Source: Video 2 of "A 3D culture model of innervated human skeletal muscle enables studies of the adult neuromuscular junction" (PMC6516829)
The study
The authors grow human muscle progenitor cells into multinucleated muscle fibers, either flat on coated tissue culture plastic (2D) or inside a hydrogel anchored at both ends (3D), with or without human stem cell-derived motor neurons, and compare the fibers and their responses to stimulation.

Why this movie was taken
It is the 2D muscle-alone part of the comparison, after 2 weeks of culture, with no motor neurons. The muscle cells carry the calcium sensor GCaMP6 under a muscle-specific promoter (green, brighter when calcium rises). Acetylcholine, which acts on receptors on the muscle fibers, is used at 10 µM (printed in the frames). Single-panel epifluorescence, played in real time; the methods give 4X magnification, 12 frames per second and 37°C for calcium imaging. Black arrows added by the authors mark one muscle fiber. No scale bar or clock is visible in the frames supplied; the exact moment of acetylcholine addition is not stated.

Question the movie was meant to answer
How do muscle fibers grown in 2D respond to acetylcholine, in calcium signal and in shape, position and attachment?

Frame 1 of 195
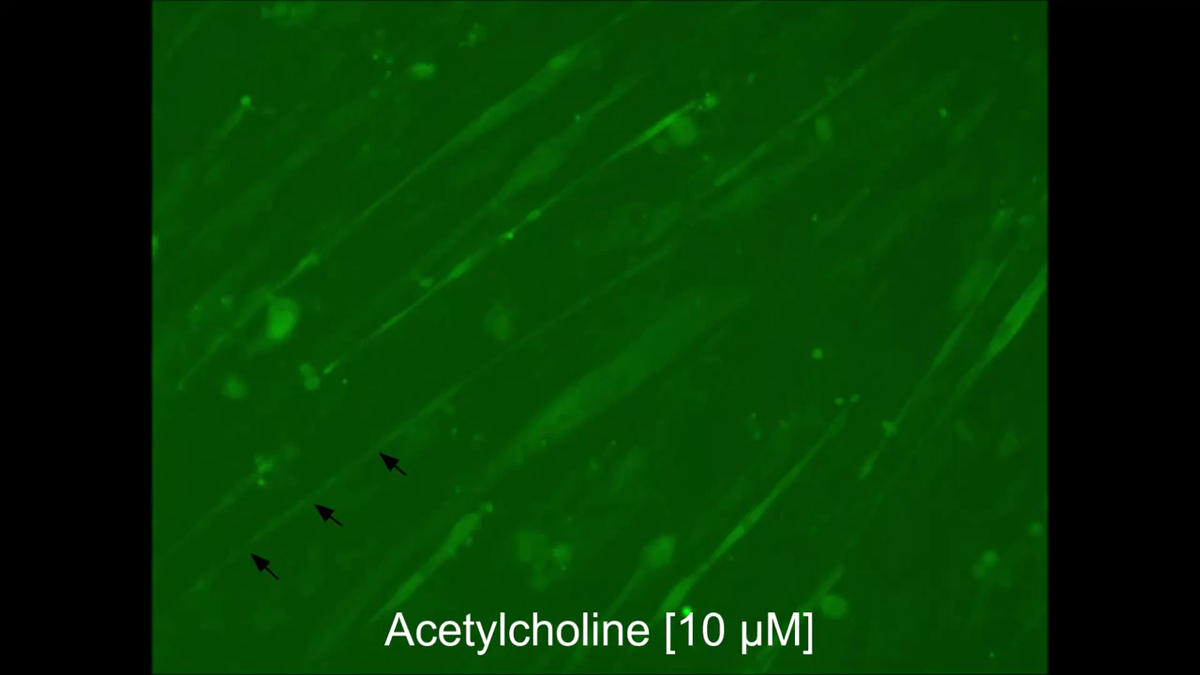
These muscle fibers formed when human progenitors fused end to end into long multinucleated cells, which now lie roughly parallel on coated plastic and hold on only through adhesions to that surface and to neighbours. With no motor neurons present, acetylcholine has to come from the bath. In skeletal muscle generally, it opens nicotinic receptors, and the inward current depolarizes the membrane. Voltage sensors in the membrane then trigger calcium release from the sarcoplasmic reticulum, and calcium binding to troponin lets myosin pull on actin. GCaMP6 reports the calcium step; any shortening, bending or loss of grip has to be read from the fibers' shape and position. The experiment therefore tests both whether the fibers respond and whether their anchorage withstands their own force.

At this moment the fibers look at rest. GCaMP6 is dim in most of them, and the arrowed fiber is barely above background, stretched thin and straight along its length, so it appears extended and still attached. A few slender fibers and rounded cells are brighter, but one frame cannot separate higher calcium from more sensor or thicker cytoplasm; the rounded cells are probably unfused or dying. Although acetylcholine is named in the frame, nothing yet indicates that it has reached the fibers.

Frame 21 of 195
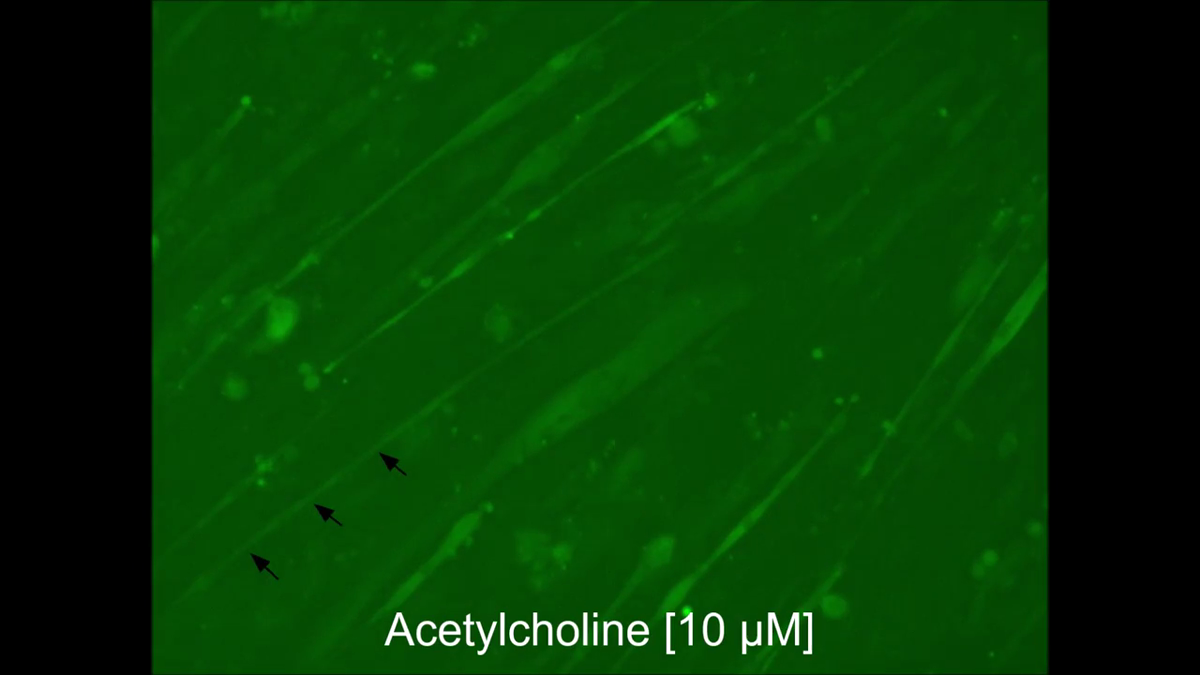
The fibers remain essentially at rest, with no synchronous calcium release and no contraction. Over about 1.1 seconds, counting 12 distinct images per second because every third movie frame repeats the one before, GCaMP6 stays near its starting level in the broad fibers. The arrowed fiber and a few other thin fibers are slightly easier to see, but this faint gain could be image sharpening after the first frame, so it is not firm evidence of rising calcium.

The arrowed fiber is still straight, and the other fibers keep their length, position and spacing, so their adhesions are not yet visibly challenged. In skeletal muscle, receptor opening and calcium release take milliseconds, so a delay of a second would more likely reflect acetylcholine not yet having been added or still mixing through the bath than slow excitation. The steady signal in the brighter fibers and rounded cells also gives no sign of spontaneous twitching, making this a quiet baseline for judging any later response.

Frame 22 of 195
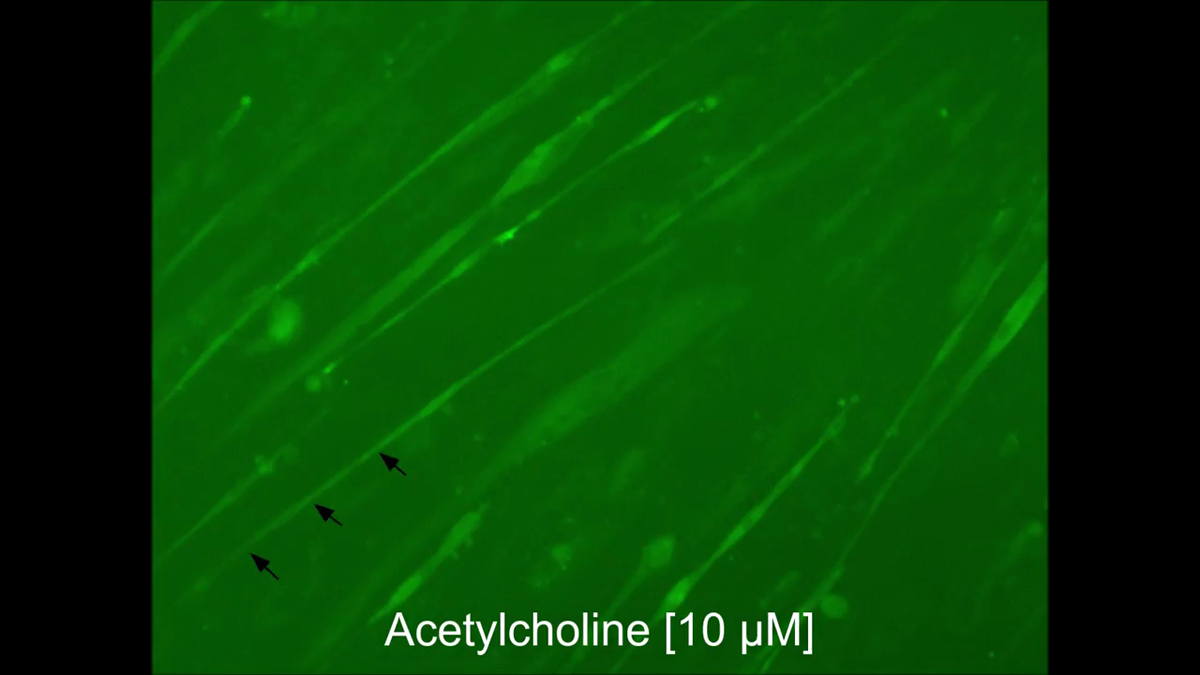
Several fibers have now raised their cytosolic calcium, the first convincing response in this movie. GCaMP6 brightens along long stretches of the arrowed fiber and its upper neighbours, including a spindle-shaped fiber that was barely visible before. The background rises slightly too, but the gain is uneven: the broad central fiber hardly changes, which argues against an illumination shift alone. Acetylcholine is probably depolarizing the responders, with excitation spreading along the membrane and releasing stored calcium along their length. The weak responders may have fewer receptors or less mature release machinery.

Many loose rounded cells and particles vanish in the same step while the fibers stay put. Fluid addition probably swept them away, and the suddenness suggests a cut in the recording, so the calcium rise cannot be timed from this interval. The earlier quiet period was therefore probably before acetylcholine was added. The responding fibers remain straight, with visible ends in place, so calcium has risen without obvious shortening or detachment yet.

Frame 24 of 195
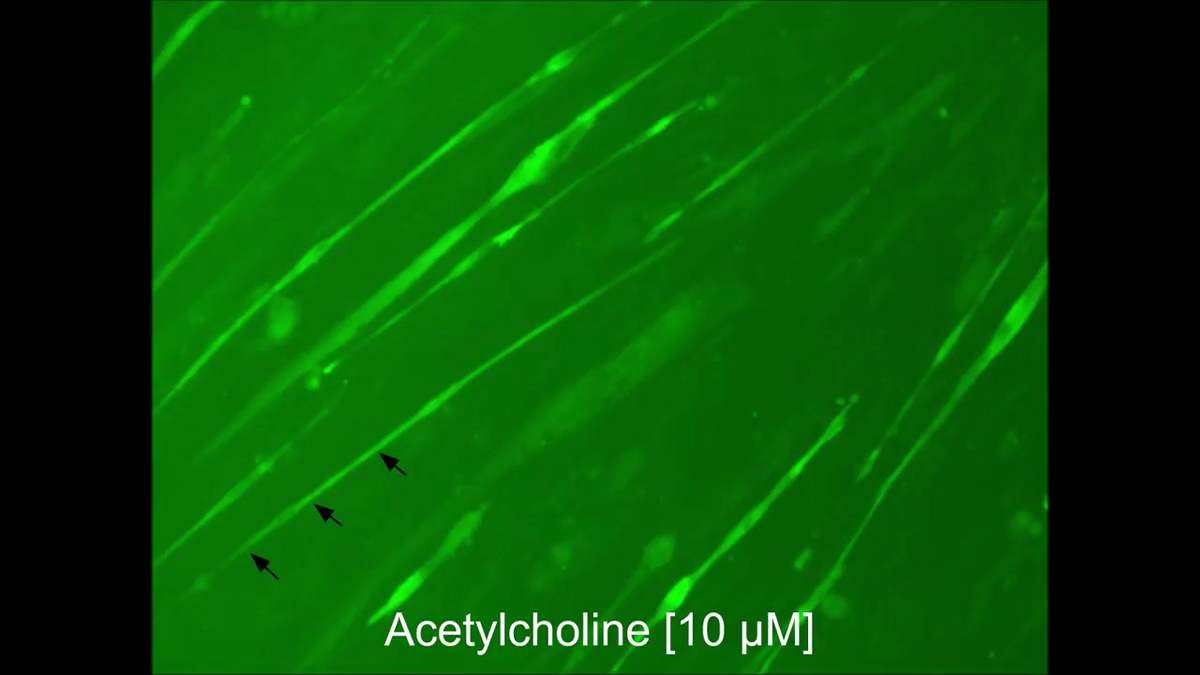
Calcium release is now strengthening and recruiting fibers across the culture within one new image, about 0.08 seconds at 12 distinct images per second. GCaMP6 brightens along most of the arrowed fiber, in the large spindle-shaped fiber above it and in separate fibers to the lower right. Within the arrowed fiber the middle leads and the far end lags, so excitation has not yet filled it evenly. Because separate fibers rise together without nerves, acetylcholine is probably reaching their receptors through the bath and exciting each one independently. Several rounded cells brighten little beyond their surroundings, which makes a general increase in illumination a poor explanation. The broad central fiber now gains a modest signal, so it is a weak or late responder rather than a silent one.

The fibers keep their paths, and the visible ends of the arrowed fiber hold their places. Calcium may already be engaging myosin, but any force is either still building or being resisted by intact adhesions; GCaMP6 alone cannot separate these.

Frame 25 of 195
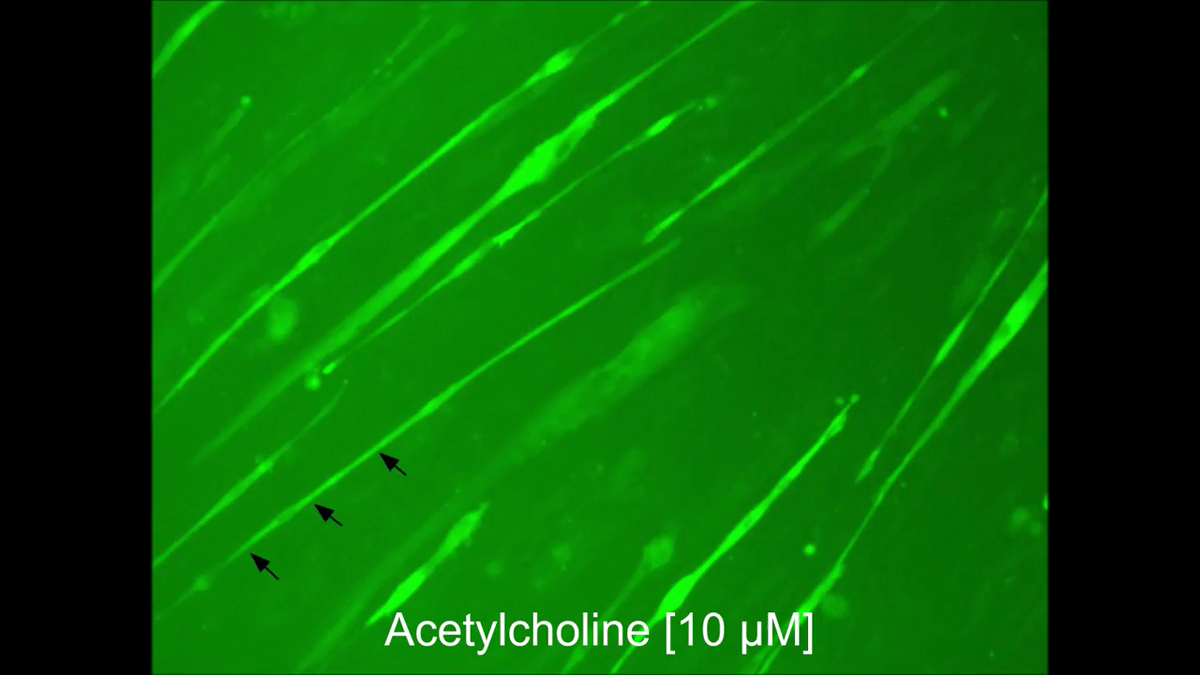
Calcium release is now spreading to the slower responders. Within one new image, about 0.08 seconds at 12 distinct images per second, GCaMP6 rises along most of the broad central fiber, and a faint branched fiber near the upper right becomes distinct. The background brightens too, but these fibers gain more than their surroundings. This supports late recruitment of the central fiber, although its peak cannot yet be judged. Its signal climbs faster toward the upper end than lower down. The lag could reflect later acetylcholine arrival, fewer receptors or slower depolarization of a wide fiber.

The arrowed fiber fills unevenly: its middle is already near a plateau, while its lower part keeps rising and its far end roughly doubles. A single action potential would normally invade a fiber this fast without a visible lag, so receptors or release machinery may be sparser toward the ends, or local depolarization may dominate. The fiber stays straight with its visible far end in place, and its neighbours also keep their paths. Calcium is therefore still rising across the culture ahead of any visible shortening or loss of attachment.

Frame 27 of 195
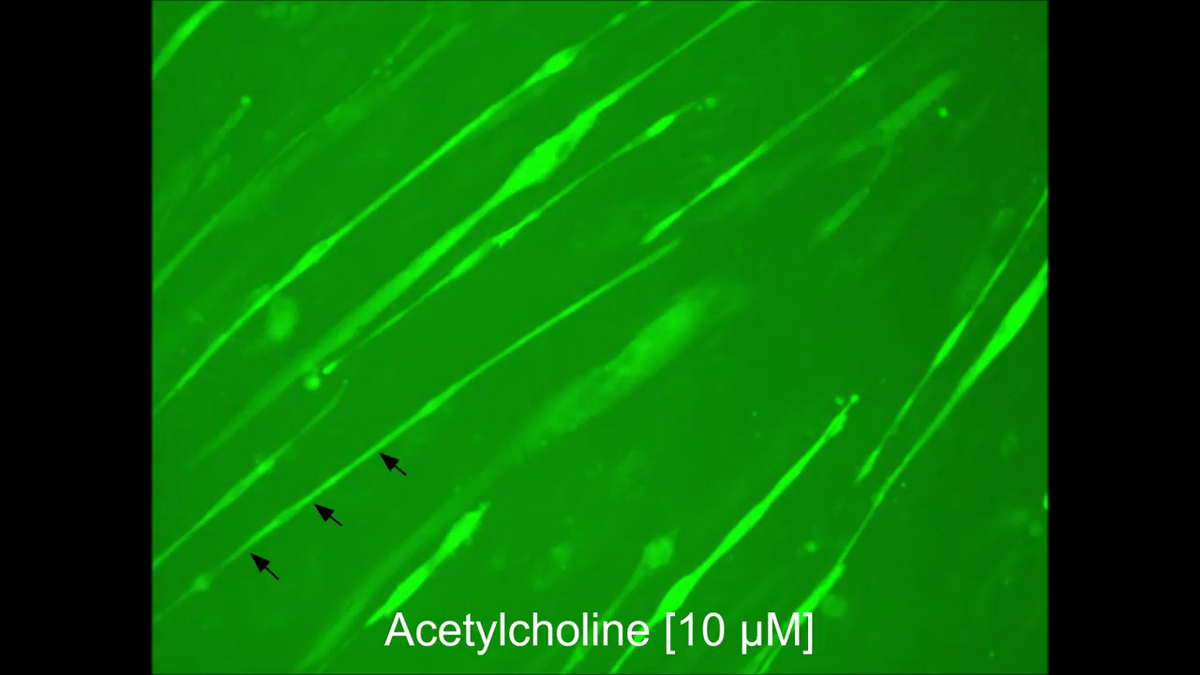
Calcium is still climbing in the late responders, about 0.08 seconds on at 12 distinct images per second. GCaMP6 rises again along the broad central fiber, most strongly toward its upper end, and both arms of the branched fiber near the upper right brighten together. Two arms rising without a visible front suggest one continuous cytoplasm excited along its whole membrane, though overlapping fibers could look the same. The background brightens as well, perhaps from out-of-focus cells or from the added solution, but these fibers gain more than it does. The stronger upper end of the central fiber may hold more receptors or release sites; thickness alone would not make it rise sooner.

Among early responders, the middle of the arrowed fiber is flat and unsaturated, so it has probably reached a plateau, while its far end still climbs. Stretches of the spindle-shaped fiber are saturated, which would hide a further rise there. All visible fiber ends and the branch point hold position, so adhesions are still withstanding whatever force myosin has begun to generate.

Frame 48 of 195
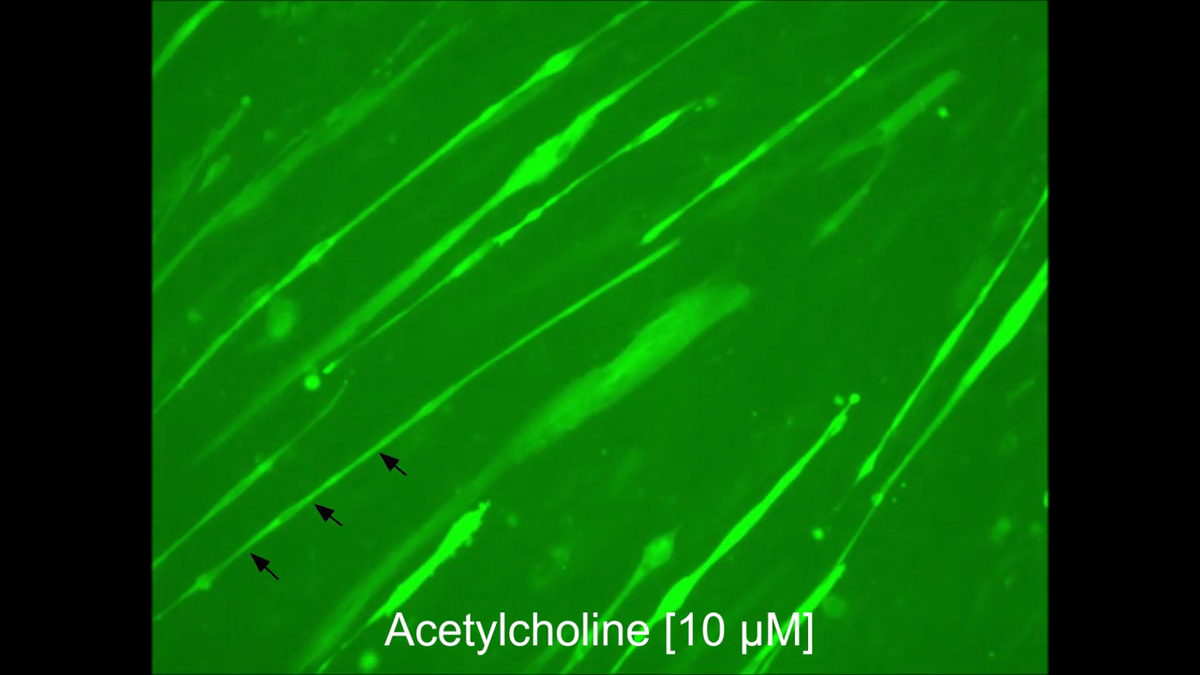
Calcium stays high for about 1.2 seconds, at 12 distinct images per second, as the last responders fill in. In the broad central fiber, GCaMP6 levels off first near its upper part, then climbs more slowly in the tip and lower part. The arrowed fiber's far end also keeps brightening after its middle has levelled off, and broad fibers in the upper left become clearer. The background peaks early and then falls while the fibers stay bright, so stray light does not explain the plateau. A single skeletal muscle calcium transient is usually over well within a second, so acetylcholine remaining in the bath is probably keeping the membrane depolarized or firing repeatedly; slow GCaMP6 decay may lengthen the signal.

Force is still contained. The arrowed fiber stays bright and straight with its far end in place, the branched fiber keeps its fork, and the ragged short fiber beside the lower central fiber keeps its position. Its side bumps were already present at rest and are easier to see now that it is bright, so they are not a sign of contraction. No fiber has detached.

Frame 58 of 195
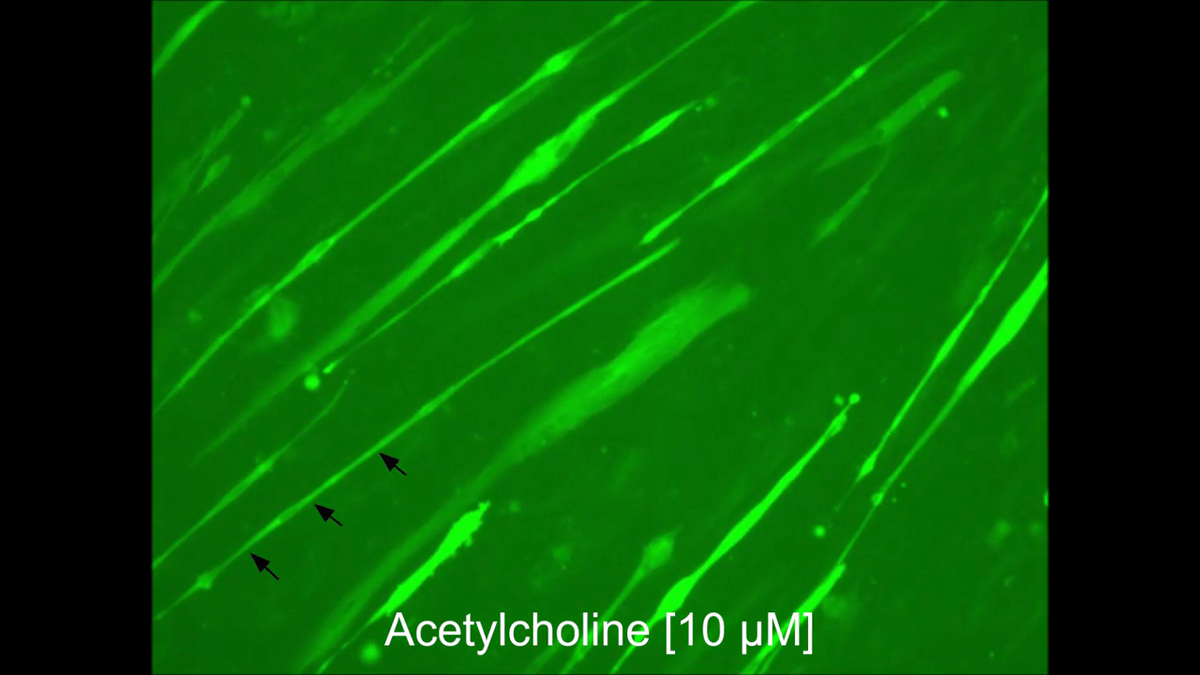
The fibers hold their calcium high for roughly another 0.6 seconds, at 12 distinct images per second, with no new recruitment and no clear recovery. GCaMP6 stays bright in the arrowed fiber, the broad central fiber and the branched fiber while the background loses about a quarter of its earlier rise, so the plateau belongs to the fibers. Its persistence fits continued receptor activation by acetylcholine in the bath, with release keeping pace with reuptake into the sarcoplasmic reticulum. Slow sensor decay could still contribute, and saturation hides small changes in the brightest fibers.

Sustained calcium has produced almost no shortening. The arrowed fiber stays straight with its far end in place, although its lower part has crept inward by a few thousandths of its visible length, too little to count as slipping on its own. The parallel fibers at the right keep their tapered ends and spacing, and the ragged short fiber does not retract. Adhesions may be holding the fibers nearly isometric, or their contractile machinery may generate little force.

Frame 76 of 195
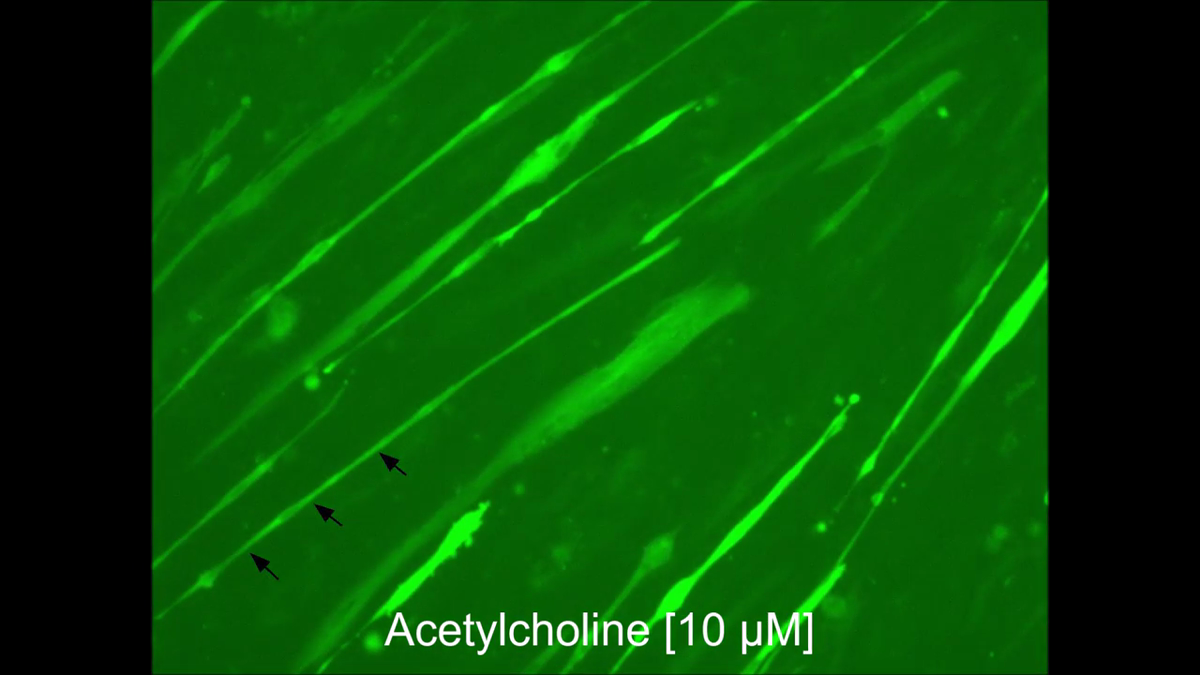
The fibers stay in the same high-calcium state for another second or so, at 12 distinct images per second, making the elevation about 3 seconds long since the first visible response. The image dims, but nearly all of that is the background; above it, GCaMP6 is unchanged in the arrowed, central and branched fibers and slips by only a few percent in the long thin fiber above the spindle-shaped one. In skeletal muscle, reuptake into the sarcoplasmic reticulum would clear a single release much sooner, so acetylcholine in the bath is probably still driving the fibers. Desensitization of these receptors is reported on scales from milliseconds to minutes [PMC8366537]; whatever has occurred has not yet brought calcium down.

The arrowed fiber shows the first hint of yielding. Its lower swelling continues to creep toward the far end, while the middle hardly moves and the far end holds, so the lower part is shortening very slightly or its grip is starting to slip. The central, branched and parallel fibers do not move. Their adhesions hold, and calcium elevation alone is not enough to show how much force the fibers make.

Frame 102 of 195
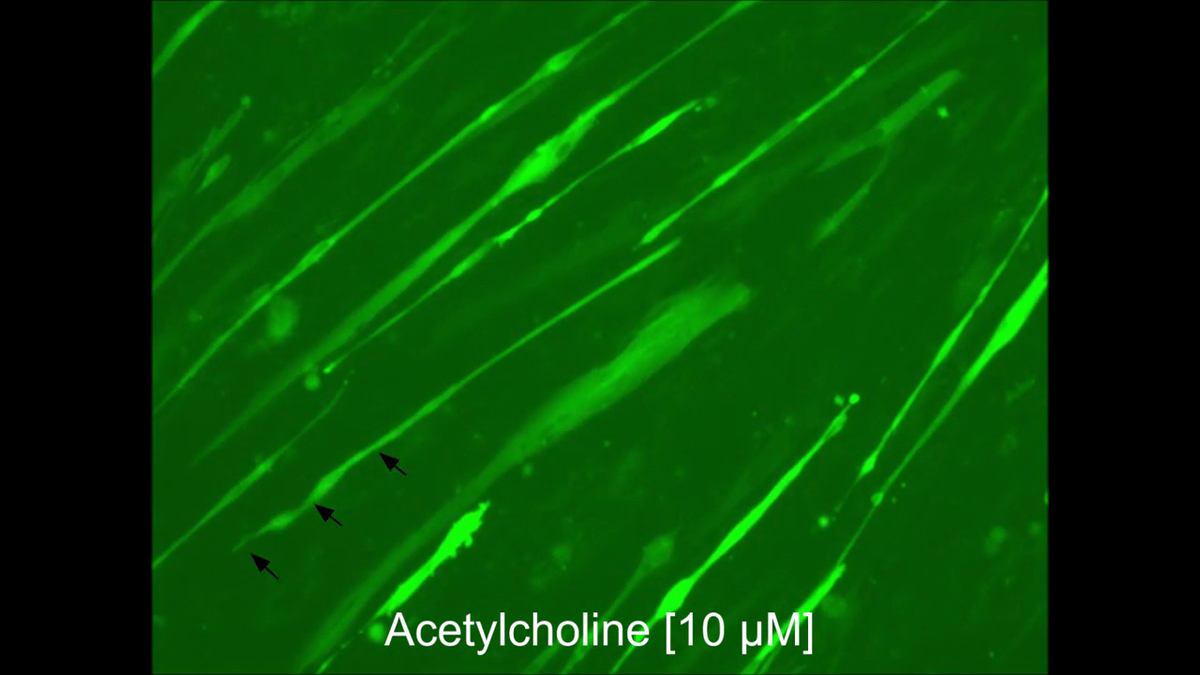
The arrowed fiber is losing its anchorage and pulling itself in, the first clear mechanical failure, over about 1.4 seconds at 12 distinct images per second. Its lower end slides inward from the field edge while its far upper end holds, and a small swelling near the free end travels with it. The slide starts almost imperceptibly, speeds up, slows, then jumps again at the end of the interval. With calcium still high, active myosin force probably exceeded the adhesion; recoil of stored elastic tension likely contributes. The stop-and-go slide suggests remaining contacts peel off in turn, although the initial release may have occurred outside the field.

Shortening is concentrated in the lower part: the stretch between the swelling and the fiber between the upper two arrows loses about a third of its length. It thickens and kinks near the middle arrow while the upper part stays straight and probably still attached. The brighter GCaMP6 there may simply reflect bunched cytoplasm. This argues against little force as the reason for this fiber's earlier stillness. Neighbouring fibers keep their positions at high calcium, so a moving dish is excluded and failure depends on each fiber's balance of force and grip.

